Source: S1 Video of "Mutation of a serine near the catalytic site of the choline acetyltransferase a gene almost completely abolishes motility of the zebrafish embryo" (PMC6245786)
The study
Chata encodes one of the two zebrafish enzymes that make acetylcholine, the transmitter used between motor nerves and muscle. The authors characterise tk64, a mutant line from a chemical (ENU) mutagenesis screen that carries a single amino acid change in this enzyme, and compare mutant with wild-type embryos.

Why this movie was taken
It is the wild-type recording of a touch test; a second video shows mutants. Embryos are 48 hours post-fertilization. The view is a single greyscale panel, 480 by 480 pixels, of several whole embryos in a round dish. No fluorescent marker is mentioned for this test. There are no labels, clock or scale bar in the frames seen; frame rate and scale are not stated. The file has 2418 frames but only about 484 distinct ones, so many are repeats. The paper does not describe the touching tool, or say whether the wild types are siblings of mutants.

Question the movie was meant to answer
How, if at all, do wild-type embryos respond when touched at this age?

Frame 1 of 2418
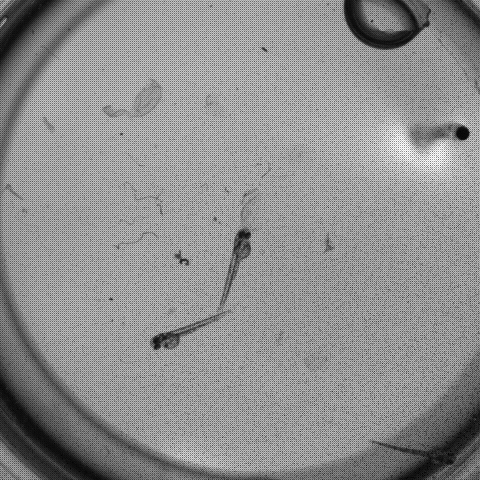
These 48-hour embryos carry a working escape circuit, and the movie asks whether touch can drive it all the way to muscle. From other work in zebrafish, touch excites sensory neurons (trigeminal on the head, Rohon-Beard in the trunk and tail), which recruit hindbrain reticulospinal cells such as the Mauthner neuron and spinal interneurons. Motor neurons then release acetylcholine onto nicotinic receptors of the segmented trunk muscle. One side contracts while the other is inhibited, giving a fast bend, and alternating contractions then propel the animal. Choline acetyltransferase makes that acetylcholine, so swimming is a readout of whether the enzyme supplies enough transmitter; these wild types set the baseline.

At this moment the circuit appears to be idle. Two embryos rest near the middle of the dish with straight tails almost meeting, and a third lies against the rim. Pigmented eyes, a rounded yolk and a long, extended trunk fit the stated age. They are free of their chorions, and the thin, crumpled membranes nearby are probably the shed remains. The blurred object dimpling the water surface, well away from the central pair, is probably the touching tool. One frame cannot exclude movement, but no body is bent as in an escape.

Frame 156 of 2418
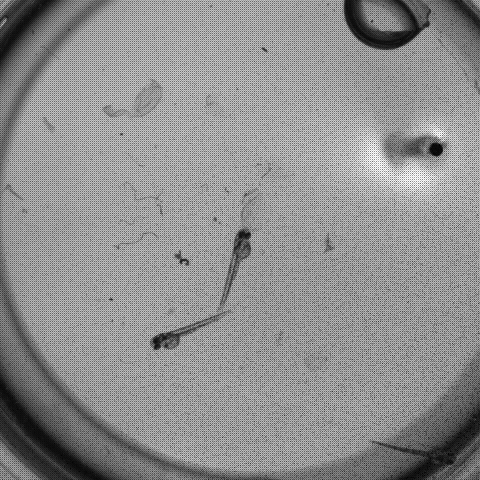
The escape circuit stays silent: all three embryos hold the same straight posture and position, so motor neurons are not driving any visible trunk contraction. The probable touching tool is advancing steadily toward the central pair, which strengthens that identification, but it is still well short of their skin. Without contact, Rohon-Beard and trigeminal endings probably have little to excite them, and the moving shadow evokes no visible bend. Loose debris nearby stays exactly in place, so there is no sign of water flow reaching the animals.

This stillness is useful as a baseline. In other zebrafish work, the spontaneous coiling of the first day has largely faded by 48 hours, and embryos rest between occasional swims, so inactivity here does not imply weak muscle or a lack of acetylcholine. It means that a bend starting at contact could be more confidently attributed to touch, although the unstated frame rate leaves the length of this quiet period unknown.

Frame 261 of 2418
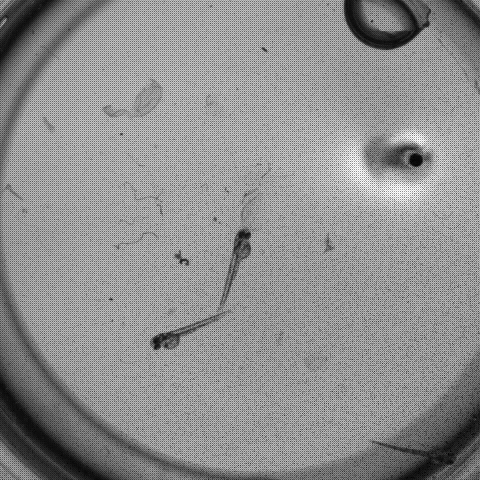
The embryos remain at rest, with no visible bend or change of position in any of the three, so trunk muscle is still not being driven to a visible contraction. The probable touching tool keeps the same slow, even pace, gaining about a quarter of a body length on the central pair, and has not reached skin, so the touch pathway has not yet been tested.

The loose debris beside the embryos stays put, so little flow seems to be reaching them, and their silence therefore says little about their sensitivity to flow. From other zebrafish work, visually evoked behaviour generally appears around the third day and lateral-line hair cells are only starting to mature at 48 hours, so an approaching object is probably a weak stimulus at this age compared with direct skin contact.

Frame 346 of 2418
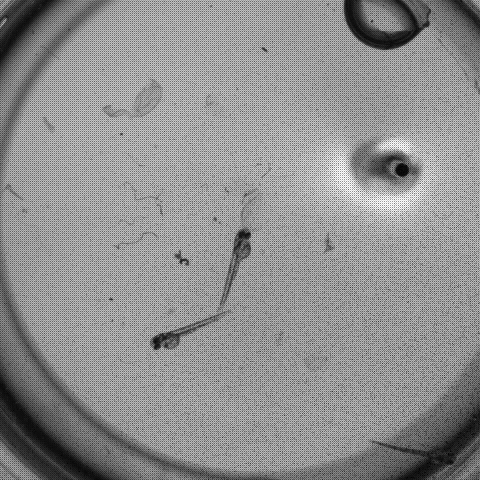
The escape circuit is still silent. All three embryos keep the same straight posture and place, so no motor neuron output strong enough to bend a trunk is visible. The probable touching tool continues its slow, steady approach but remains well short of skin, so this extends the baseline rather than showing a failure to respond.

The embryo with its head toward the tool's half of the dish is the nearer of the central pair. The tool's path has been straight so far, and if it continues, it would meet this embryo near the back of the yolk and the front of the trunk, which would probably test Rohon-Beard rather than trigeminal input. The tails of the pair lie almost end to end without provoking either animal; if they do touch, such steady, light contact is apparently not enough to start a swim. From other zebrafish work, the swim bladder is not yet inflated at this age, so resting on the bottom between swims is normal and costs little muscle activity.

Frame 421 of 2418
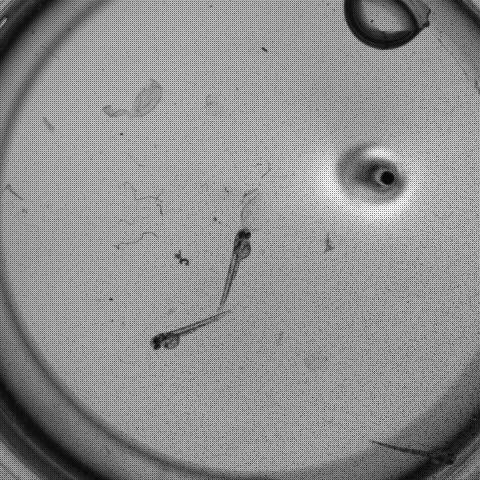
The touch circuit has still not been engaged: all three embryos keep the same straight trunks and positions, so their motor neurons show no output strong enough to bend the body. The probable touching tool creeps toward the central pair without reaching skin, and the loose debris near the closest embryo stays put, so little mechanical stimulus is probably arriving through the water. The quiet baseline simply lengthens; it reveals nothing yet about acetylcholine release at the muscle.

The tool holds its straight course toward the back of the nearer embryo's yolk and the front of its trunk, so first contact would probably excite Rohon-Beard endings there. From other zebrafish work, the site matters: exciting Rohon-Beard neurons that serve more anterior skin gives a larger trunk flexion than exciting more posterior ones (PMC4904276), and head touch tends to evoke a large turning bend away, while tail touch more often drives forward swimming. A front-trunk contact should therefore favour a strong bend.

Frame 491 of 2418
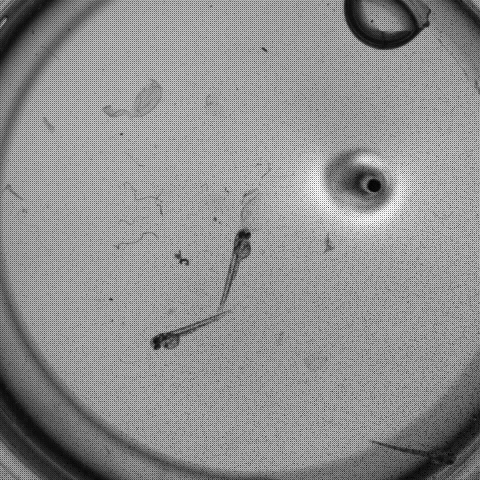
The embryos are still at rest. None of the three bends or shifts, so their motor neurons still produce no trunk contraction large enough to see. The probable touching tool has crept further toward the nearer central embryo, still on a straight line to the back of its yolk and front of its trunk, but clear water separates it from the skin. The debris lying between them has not moved either, so the sensory endings have probably received little mechanical input.

This stillness does not mean the whole nervous system is inactive, because firing too weak to bend the trunk would be invisible here, as would the small spontaneous releases of acetylcholine that other work records at resting zebrafish neuromuscular junctions. The movie reports only whole-body movement, so it will reveal cholinergic drive to muscle only once touch, or a spontaneous swim, recruits enough motor neurons together.

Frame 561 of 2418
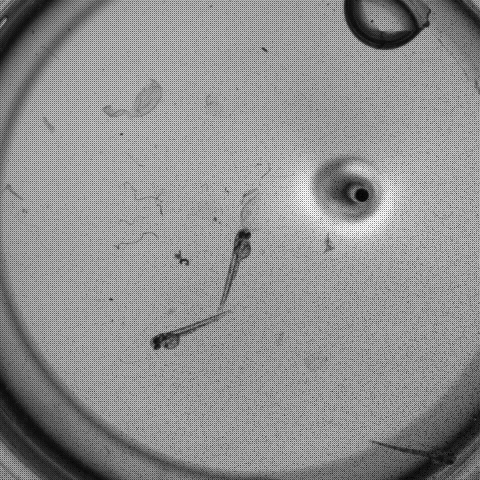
The escape circuit remains silent: no embryo bends or shifts, so motor neurons still drive no visible trunk contraction. The probable touching tool creeps closer to the central pair at an unchanged pace and along the same line, but clear water still separates it from skin and touch remains untested.

Contact on that line, near the junction of yolk and trunk, would mainly excite Rohon-Beard endings, with trigeminal endings serving the head. From other work in larval zebrafish, head touch recruits the Mauthner cell together with its segmental homologues in the hindbrain, whereas tail touch relies mainly on the Mauthner cell, giving a less sharply turned escape. In younger embryos, at 30 to 34 hours, the bend evoked by trunk touch survives removal of hindbrain input, so spinal circuits can be enough (PMC4904276). Any of these routes ends on cholinergic motor neurons, so the site of contact would alter the form of the response more than its dependence on acetylcholine.

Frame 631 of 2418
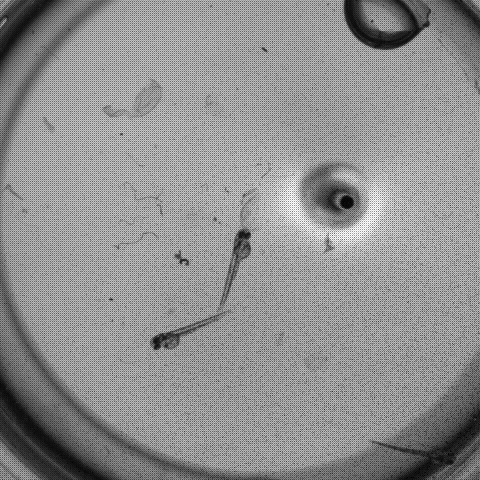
The escape circuit stays silent: all three embryos keep their straight trunks and positions, so motor neurons still drive no visible contraction. The probable touching tool creeps on without reaching skin, and nearby debris is not displaced, so the baseline continues and touch remains untested.

The tool's course stays straight and its pace even, toward the back of the yolk and the front of the trunk of the nearer embryo. A stimulus that approaches this smoothly offers no sudden jerk or change of direction that could itself startle the animal, so Rohon-Beard endings will probably get their first abrupt input only at contact.

One benefit of this undisturbed wait is that the touch pathway should be fresh. In other zebrafish work, repeated stimulation can weaken escape responses through habituation, whereas these embryos have received no visible touch since the movie began, although handling beforehand is unknown.

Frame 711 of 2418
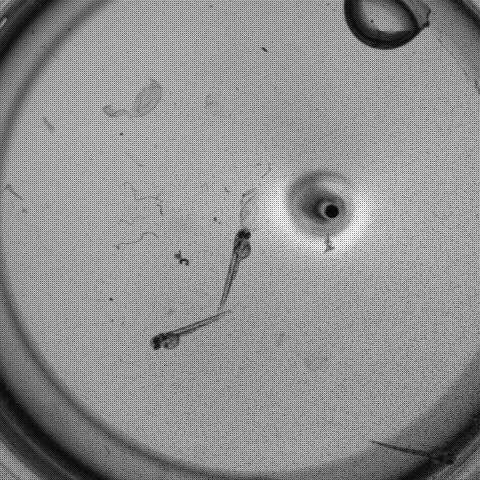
The escape circuit is still silent. All three embryos hold the same straight posture and place, so motor neurons drive no visible trunk contraction. The probable touching tool keeps creeping in without reaching skin, still on a line toward the yolk and front trunk of the nearer embryo, where Rohon-Beard endings would probably be excited first.

The approach brings one possible confound. The dimpled water around the tool focuses light into a bright rim, which is now close to that embryo's head. From other zebrafish work, a bright flash can evoke movement through light-sensitive hindbrain cells at about 30 to 40 hours, a response that largely fades by 48 hours. A slow, modest brightening is therefore probably a weak drive, and no bend accompanies it so far. If the embryo moves only at contact, touch remains the better explanation.

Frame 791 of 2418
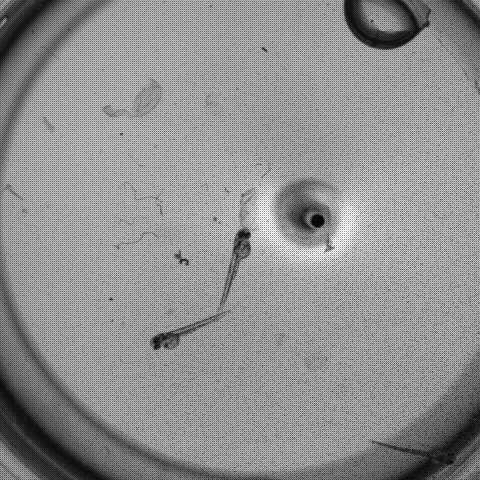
The escape circuit remains silent: none of the three embryos bends or shifts, so their motor neurons still drive no visible contraction. The probable touching tool creeps on toward the yolk and front trunk of the nearer embryo, with water still separating it from skin. Its bright rim has moved closer to that embryo's head without evoking a bend, which further weakens slow brightening as a trigger.

The quiet period also matters for the transmitter supply. From other work, choline acetyltransferase joins choline to acetyl-CoA in the nerve terminal, and a transporter then packs the acetylcholine into vesicles. Terminals at rest use little of it, so these wild types probably hold well-filled stores. A first bend after touch would therefore draw mainly on stored acetylcholine, while prolonged or repeated swimming would depend more on continued synthesis. The duration of any response may thus be as informative as whether one occurs.

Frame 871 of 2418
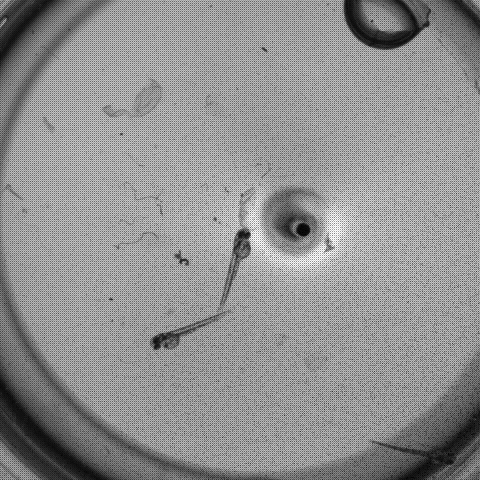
The escape circuit is still silent: none of the three embryos bends or shifts, so motor neurons drive no visible trunk contraction. The probable touching tool has crept to just over half a body length from the nearer embryo, still heading toward its yolk and front trunk. It has passed close to a piece of debris without displacing it, so water movement at the embryo's more distant skin is probably weak. The bright rim now reaches the embryo's head, again without evoking a bend.

The tool is coming from the yolk side of an embryo that lies tilted, with its yolk displaced toward the tool though both eyes can be seen, so contact will not be cleanly left or right. From other zebrafish work, touch on one side turns the animal to the other: the Mauthner axon crosses in the hindbrain, and spinal circuits can also produce the opposite-side bend after trunk touch (PMC4904276). If such a route is used here, acetylcholine should first contract muscle on the flank farther from the tool and turn the embryo away from it, although the tilt will blur that test.

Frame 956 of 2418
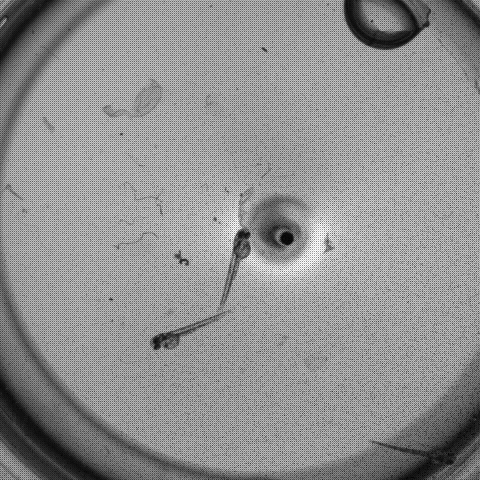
The escape circuit is still silent: all three embryos hold straight trunks and unchanged positions, so motor neurons drive no visible contraction. The probable touching tool has closed to a little over a third of a body length from the nearer embryo, still on a line toward the back of its yolk and front trunk. The edge of the dimpled water now appears to reach that embryo's head and yolk, yet the embryo does not stir. Deformation of the surface overhead is therefore probably a poor substitute for skin contact.

When contact comes, the sensory and motor halves of the reflex should rely on different transmitters. From other zebrafish work, Rohon-Beard and trigeminal neurons signal mainly with glutamate, as do many of the excitatory interneurons they recruit, while motor neurons use acetylcholine on muscle. A shortage of choline acetyltransferase would thus be expected to weaken motor output most directly, although cholinergic signalling within the spinal cord could also contribute.

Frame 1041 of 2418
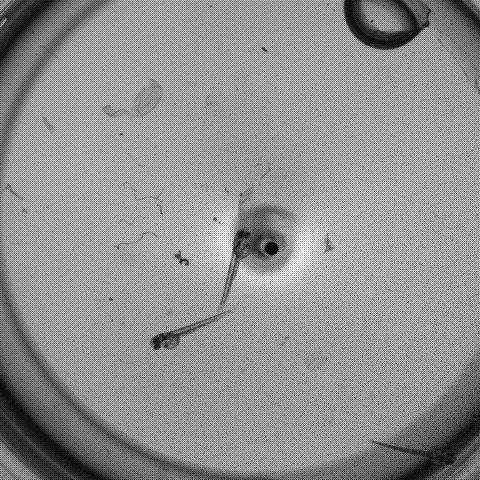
The escape circuit is still silent: the nearer embryo keeps its straight trunk and its place, as do the other two, so motor neurons drive no visible contraction. The probable touching tool has closed to about a sixth of a body length from its yolk, with a narrow strip of water remaining, and its line runs toward the trunk just behind the yolk. First contact there would favour Rohon-Beard endings over trigeminal ones.

The embryo's head has also passed from the bright rim into the shaded dimple without a bend, so neither brightening nor dimming is an effective trigger here. That fits other zebrafish work in which retinal signalling to the brain is still immature at 48 hours. In that work, Rohon-Beard neurons end as free, branching fibres within the skin, so they probably need the skin itself to be deformed, which a nearby tool moving this slowly may hardly do.

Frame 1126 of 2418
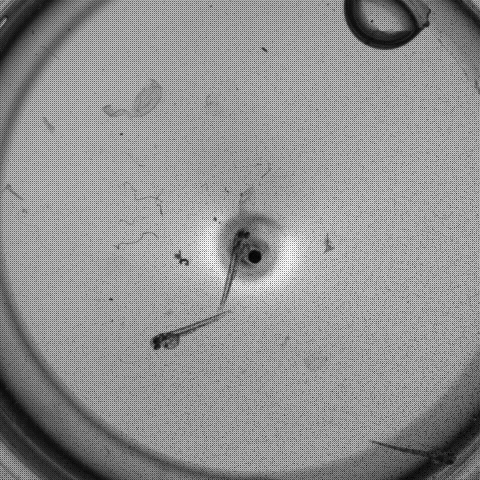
The escape circuit is still silent, even though the probable touching tool now just overlaps the edge of the nearer embryo's yolk, where the yolk meets the trunk. That embryo keeps its straight tail and its place, as do the other two, so motor neurons drive no visible contraction. Because we look down on the dish, overlap is not proof of contact: the tip could still lie above the skin. The dimple bends the light passing through it and distorts the yolk's outline, so a small dent there could not be recognised, but the tail beyond the dimple has not moved at all.

If the tip has already grazed the skin, the stimulus was probably below threshold. From other zebrafish work, Rohon-Beard neurons need the mechanically gated channel Piezo2b to respond to light touch, and a slow, faint deformation may open too few channels to fire enough of them. The Mauthner cell in turn needs strong, near-synchronous input, so silence here would not by itself indicate a motor or acetylcholine deficit.

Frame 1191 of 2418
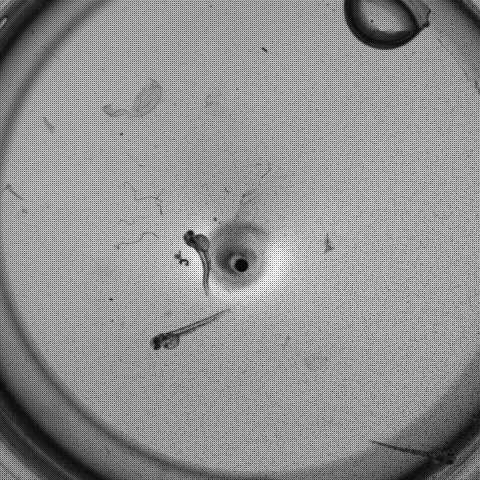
The escape circuit has fired. The nearer central embryo stays straight while the probable touching tool edges further onto its yolk-trunk region, until shortly before frame 1156, when it suddenly bends its tail away from the tool, then folds into a tight C that swings its head away. The trunk next curves deeply the opposite way and nearly straightens, carrying the animal clear by about two-thirds of a body length. This reversal implies alternating contraction of the two sides, so motor neurons are probably releasing enough acetylcholine to drive muscle strongly and repeatedly.

The long silence beforehand, and the stillness of the other embryo whose tail lay beside this one, favour direct touch over vibration or flow, although the contact itself is hidden. Rohon-Beard input may have recruited the Mauthner cell or related hindbrain neurons; spinal circuits alone are another candidate, since in younger embryos trunk touch still evokes an opposite-side bend without hindbrain input (PMC4904276). Bending away from the tool fits either crossed route, but the embryo lay tilted with its yolk toward the tool, so the direction cannot cleanly show a crossed pathway.

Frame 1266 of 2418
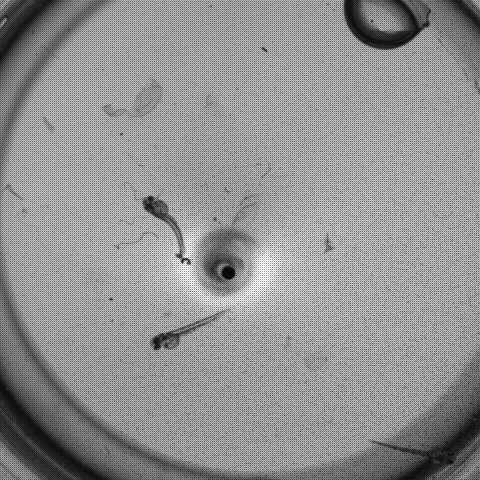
The escape has moved from its first large C-bend into swimming. The touched embryo first folds so that its body looks foreshortened from above, a sign that it is still rolled and bending partly up or down, then its tail sweeps to one side and the other at least twice more. Curvature is strongest toward the tail, while the head swings less. The body advances headfirst, away from the tool, by about 0.6 of a body length.

Such alternation is what a spinal rhythm generator would produce. From other zebrafish work, excitatory interneurons drive motor neurons on one side while commissural glycinergic neurons inhibit the other, although at three days the tail-beat rhythm still depends only weakly on glycine (PMC7029186), so inhibition may set the timing less here. Each new bend needs another round of acetylcholine release and its rapid clearance by acetylcholinesterase, so these synapses sustain transmission beyond a single contraction. This short bout could still run on stored transmitter and does not test synthesis.

The second embryo stays straight although the tool and a swimming neighbour are close, which further supports direct touch as the trigger.

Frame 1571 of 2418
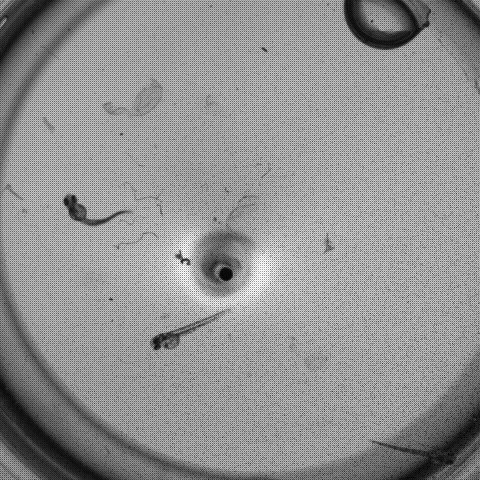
The touched embryo's motor circuit keeps driving trunk muscle well after the tool has been left behind, so the bout is probably sustained by spinal and hindbrain activity rather than renewed skin contact. After several more alternating beats, the embryo folds sharply just behind the yolk and turns to its left through roughly a third of a circle, straightens, then bends repeatedly and veers back to the right by about as much, ending about three-quarters of a body length farther from the tool.

The final shallow S, with opposite curvatures along the trunk, fits segmental muscle contracting in sequence from head to tail, so motor pools must release acetylcholine in a graded order. In other zebrafish work, swimming at two to three days comes in infrequent bursts lasting a few seconds, giving way to shorter, more frequent bouts by four to five days (PMC7029186).

The embryo also rights itself. After the turn its tail is foreshortened and its yolk bulges to one side, so it is lying rolled and bending partly up or down; as it swims off, the yolk comes to sit on the midline between two evenly visible eyes. Balance control is probably still immature. The other two embryos remain still, keeping the response specific to the touched animal.

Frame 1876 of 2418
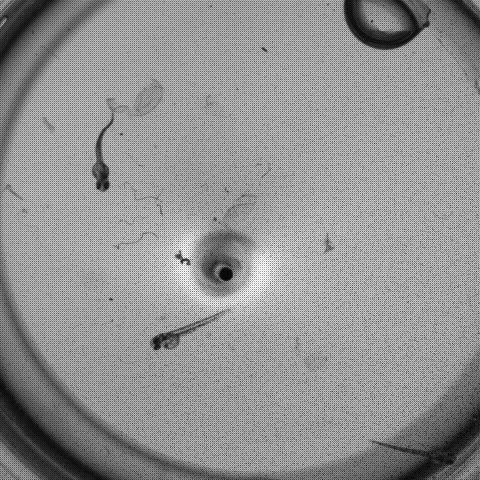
The touched embryo's spinal circuit is still driving trunk muscle in alternation, now with a bias to one side, so the swim has become a tight loop. The head turns steadily the same way through more than half a circle while the tail keeps bending to both sides, including a deep curve and several S-shapes. Probably hindbrain reticulospinal neurons add extra drive to one side's motor neurons, so those terminals release more acetylcholine or recruit more muscle. Immature steering could also contribute.

The previous bend sequence carried the embryo away; this loop brings it back, ending slightly nearer the tool with its head turned roughly toward that half of the dish. Escape at this age therefore guarantees vigorous movement, but not a straight retreat. Both eyes remain visible, so the embryo is holding itself upright. Its tail tip ends against the shed membrane and seems to shift its edge, a contact that could feed Rohon-Beard endings again. The other two embryos stay still.

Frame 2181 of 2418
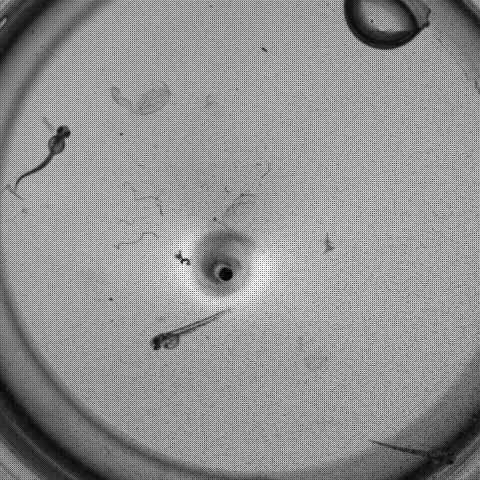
The touched embryo's motor circuit is still driving alternating trunk contractions, but the balance between the two sides shifts, late in this stretch, from turning back toward forward swimming. It first folds to its right, swinging its head by only about 35 degrees. It then bends left and right by turns, the rightward bends deeper and each adding a similar step, until it has come round by more than half a circle. The last rightward bends are somewhat shallower and the head turns more slowly. Probably a rightward bias in descending hindbrain drive is fading, though the whole bout could instead be starting to wane.

The first fold follows its tail's contact with the shed membrane, so renewed Rohon-Beard input may have sharpened it, but it is no larger than those that follow, and a swim already under way explains it equally well. The loop finishes as an escape after all, about two-thirds of a body length farther from the stationary tool. Bends still this strong, so many after contact, suggest that acetylcholine release has not run down. The other two embryos remain still.

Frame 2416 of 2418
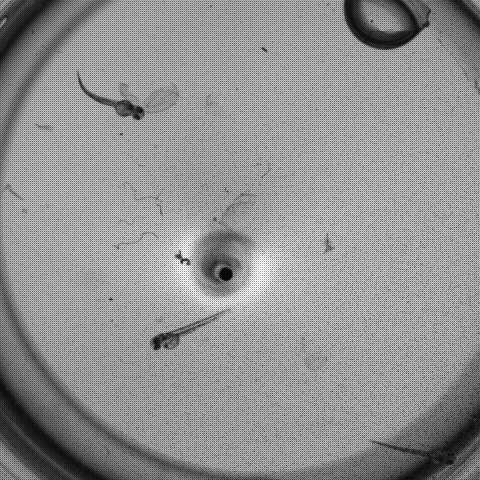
The touched embryo's spinal circuit is still producing alternating contractions as the movie ends, so the response outlasts the recording and its full duration is unknown. The tail beats from side to side at least six more times, at much the same rhythm as in the preceding loops, driving the animal nearly one body length. Left and right bends are now more nearly equal, and over the first few beats the head turns right by only about 20 degrees, so the rightward bias in motor drive has weakened although the rhythm has not.

Most of the remaining right turn, about a quarter turn in all, comes as the head arrives at the shed membrane and shifts it, leaving the animal somewhat closer to the tool. The first of these rightward swings starts just before the membrane moves, so central drive probably began it, while trigeminal endings touching the membrane could have added to the next.

One touch thus evokes vigorous, repeated swimming, consistent with effective acetylcholine release and clearance at muscle. The other two embryos never move, but they were not visibly touched, so only one animal was tested. Continued synthesis cannot be separated from stored transmitter, making the mutants the informative comparison.

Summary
A touch reflex links skin to muscle: from other zebrafish work, sensory endings excite hindbrain and spinal neurons, and motor neurons then release acetylcholine onto trunk muscle. From frame 1 to about 1151, all three embryos lay straight and still, so no motor output was strong enough to bend a trunk. The tool approached in a straight line at an even pace; its bright rim and surface dimple evoked nothing visible. Between frames 1151 and 1156, with the tool overlapping its yolk-trunk region, the nearer central embryo began to bend, folded into a tight C, then bent the opposite way and moved clear by frame 1191. Alternating tail bends followed to frame 1266, and turns, loops and strong bends continued to frame 2416, when the embryo had met a shed membrane and was still swimming. From about frame 1571 each full tail-beat cycle took about 35 frames, without obvious slowing. Such repetition implies repeated acetylcholine release, and probably effective clearance, at nerve-muscle synapses. The tool stayed behind, so central circuits probably sustained the bout. The other two embryos never moved. No clock is given, so durations are unknown.

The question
Yes: the one wild-type embryo that was apparently touched responded with a vigorous C-bend followed by sustained swimming away from the tool. The movie answers partly: the form of the response is clear, but it comes from one animal and one touch. Frames 1, 491 and 871 show the quiet baseline, 1151 the last straight posture, 1156 the first bend, 1191 the embryo swimming clear, and 2416 shows it about two body lengths from the tool and still bending. Contact is hidden from above, so touch as the trigger is inferred from timing and from the still neighbour. Latency, speed, tail-beat frequency and total duration cannot be given in real time. Acetylcholine release is inferred from movement, and the mutant comparison is not here.

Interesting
1. After an early left turn, the swim turned persistently rightward from about frame 1571 to 2181, through more than a full circle, with rightward bends about twice as deep as leftward ones. The bias then weakened while the rhythm continued, and the last right turn came mostly as the head reached a shed membrane. This could reflect uneven hindbrain drive, immature steering or an individual turning preference. The turns are clear, the cause is uncertain. Repeated trials touching each side, then imaging or ablating reticulospinal neurons, would separate these.

2. The embryo lay tilted, its yolk displaced to one side though both eyes could be seen, and was still rolled after its sharp left turn near frame 1441; by about frame 1571 its yolk sat on the midline and it swam upright. Active swimming may help it right itself, perhaps with early vestibular input. I am fairly sure of the righting, not of its mechanism. Side-view high-speed filming with and without otolith loss could test it.

3. The second embryo stayed still despite a nearby tool and escaping neighbour. Its non-contact sensitivity may be low at this age, but it could also be an unresponsive individual. I am sure of the stillness only. Touching it afterwards, and applying calibrated water pulses at different ages, would distinguish these.

